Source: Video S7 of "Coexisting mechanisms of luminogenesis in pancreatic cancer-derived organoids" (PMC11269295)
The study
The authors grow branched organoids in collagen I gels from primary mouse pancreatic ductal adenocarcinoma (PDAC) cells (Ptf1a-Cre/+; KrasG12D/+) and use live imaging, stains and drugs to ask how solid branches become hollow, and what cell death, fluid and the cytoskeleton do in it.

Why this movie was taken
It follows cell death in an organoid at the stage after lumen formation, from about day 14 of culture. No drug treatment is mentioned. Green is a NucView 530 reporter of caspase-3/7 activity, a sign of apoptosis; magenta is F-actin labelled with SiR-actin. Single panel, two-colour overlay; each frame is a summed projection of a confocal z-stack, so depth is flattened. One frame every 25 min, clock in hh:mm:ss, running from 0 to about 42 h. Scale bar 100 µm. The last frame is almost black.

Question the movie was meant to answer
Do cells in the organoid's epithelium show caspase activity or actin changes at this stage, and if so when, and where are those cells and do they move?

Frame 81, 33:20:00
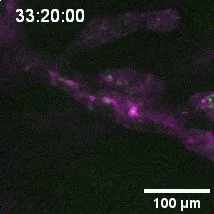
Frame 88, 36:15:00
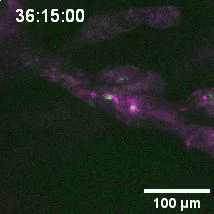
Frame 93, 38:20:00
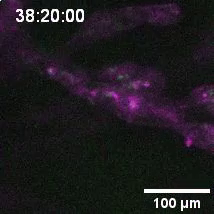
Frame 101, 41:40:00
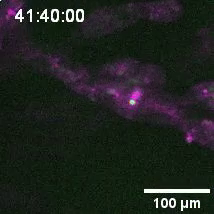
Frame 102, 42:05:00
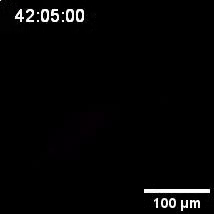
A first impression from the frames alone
A cell-sized actin focus moves basally hours before it becomes caspase-positive. Seen: an actin focus that had sat still inside the stem shifts about 10 µm toward the collagen between 35:00 and 36:15, while the bulb and other neighbours keep their places. The stem outline bulges around it, and its actin then brightens to a compact knob at the margin. NucView is only a trace at the collagen-facing tip from 37:30 and weak but persistent from 40:25. It has not detached by 41:40. Known: mutant K-Ras is reported to favour basal extrusion in pancreatic cancer cells (PMC6030118). Inference: a cell may be expelled or crawl out alive and start dying after losing its normal position, rather than being expelled because it is dying. The caspase signal may instead come from part of the cell or a neighbour. This is the only caspase site with clear displacement beyond drift.

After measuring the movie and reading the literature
Actin knot shifts outward before clear cell death
At one site in a pancreatic tumour organoid branch, a faint actin spot stretched to the outer surface and became a bright knob about four hours before a clear death signal appeared there, but an actin change hours before the death signal also occurs at places that do not move, so the movie cannot tell whether the cell was leaving alive.

What cannot be decided comes first. Whether this cell left alive or was already dying needs the unprojected stack, nuclear and membrane labels, a faster sensor and a caspase inhibitor. None is available, and the finding is one site.

The movement is real. Over frames 84-90 a faint actin focus near the far end of the stem shifts toward open collagen while its surroundings drift the other way: 9-10 µm against a collagen spot and the neighbouring branch, 6-7 µm against the bulb and the stem's own tail. It stretches to the margin, then condenses there and roughly doubles in brightness. The margin bulges a few pixels. Nothing detaches.

The death signal has three grades. A clear step comes at 40:25, about four hours after the shift. A one-frame excess appears at 36:15, as the shift completes: 26, against at most 20 at this site before and at most 19.2 in 72 quiet stem windows. It is gone in the next frame. From 37:05 to 40:00 the green is above quiet stem, but other bright actin foci gave similar values before their caspase came on, so bleed-through may explain much of it. The reader's order holds for the clear signal and is open for the weak one.

The order does not carry the inference. At both undisplaced sites in this movie that could be tracked cleanly (2 of 4 tried), actin rises before caspase: by about 2.9 h at one and 0.8-1.7 h at the other, with no basal exit. The lag at the present site is longer, which counts mildly for the reader. Loss of position is not shown, since the knob stays attached.

The basal-elimination movie (mmc9) shows both orders in three events picked by eye. One margin knob bulges about two hours before caspase; one turns green while still at the margin; one is caspase-positive inside the projected outline for about nine hours before leaving.

The paper covers the class. This movie is the field of Fig 3D, called apical elimination, whose legend marks actin-high cells without caspase; Fig 3E shows a basal knob before and after caspase. The event here comes after the last Fig 3D panel and is not mentioned. Live extrusion followed by death, and basal extrusion by pancreatic cancer cells, are published (PMC4337653).

Best reading, at about 55%: an early, incomplete, apoptosis-linked basal elimination. Live exit (18%) and local actin rearrangement (18%) remain open. What is left as new is small: the movie presented as apical probably also holds a basal-side event.

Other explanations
1. Live basal exit, then death from loss of position (about 18%). For: shift precedes the secure caspase step by about 4 h; S7 event 1 bulged about 2 h before caspase. Against: the object never left the stem, so loss of position is not shown; actin-first lags occur without exit (2 of 2 trackable sites); S7 event 3 has the opposite order.

2. Local actin reorganisation, or a new marginal focus, with no cell moving (about 18%). For: the focus was faint (about 60) and stretches rather than travels. Against: the streak is continuous across frames 85-88.

3. Change of depth or tilt in a summed projection (about 6%). Against: landmarks move smoothly the other way and actin doubles. Not excluded without the stack.

4. Late green is bleed-through or compression (about 3% for frames 98-101; open for frames 90-97). Against the late step: value 41-47 at actin about 140, against 35 at most at site A with actin 226.

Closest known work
Nearest, opened: PMC11269295 (source), Fig 3E and Video S7: basal elimination with actin rise then caspase in the same organoids. Left as new: one unreported basal-side site in the movie presented as apical, and rough timings.

PMC4337653 (opened): crowding-extruded live cells later die by anoikis; HPAF II pancreatic cancer cells extrude basally and survive. Same: live-first idea and basal direction. Differs: monolayers, S1P2, survival.

PMC9445099 (opened): same organoid system, extrusion into the lumen with apoptosis. Differs: direction.

PMC6030118 (opened; the reader's citation): basal extrusion of dying MDCK cells with centrosome aberrations; it only cites other work for the K-Ras pancreatic bias.

PMC7349681 (opened): review; apoptotic cells become hypercontractile, often downstream of caspase, and basal oncogenic extrusion has been observed. Differs: no organoid timing.

PMC9233712 (abstract opening only): fly notum, caspase-dependent extrusion.

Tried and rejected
- Drift as the cause: rejected.
- My first-draft claim that caspase is already present when the shift completes: narrowed after a temporal and quiet-stem null. It is one frame, lost at frame 89, and frames 90-97 overlap with bleed-through.
- Counting all four undisplaced sites as actin-first: rejected; only A and D tracked cleanly, B jumped, C was lost.
- Earlier death at the same focus: an older focus (x193, frames 53-64) had caspase near it at frames 44-49; the tracker jumps between the two at frames 68-69, so continuity is neither shown nor excluded.
- Weak green on the focus at frames 75-83 (z 1.3-2.4) lies within the null.
- Duplicate frames: none in 77-101; green background varies 17-39 and was subtracted.
- 'Rightbranch' drift fit failed after frame 90 and was replaced by spot tracking.
- First script failed on a missing module.

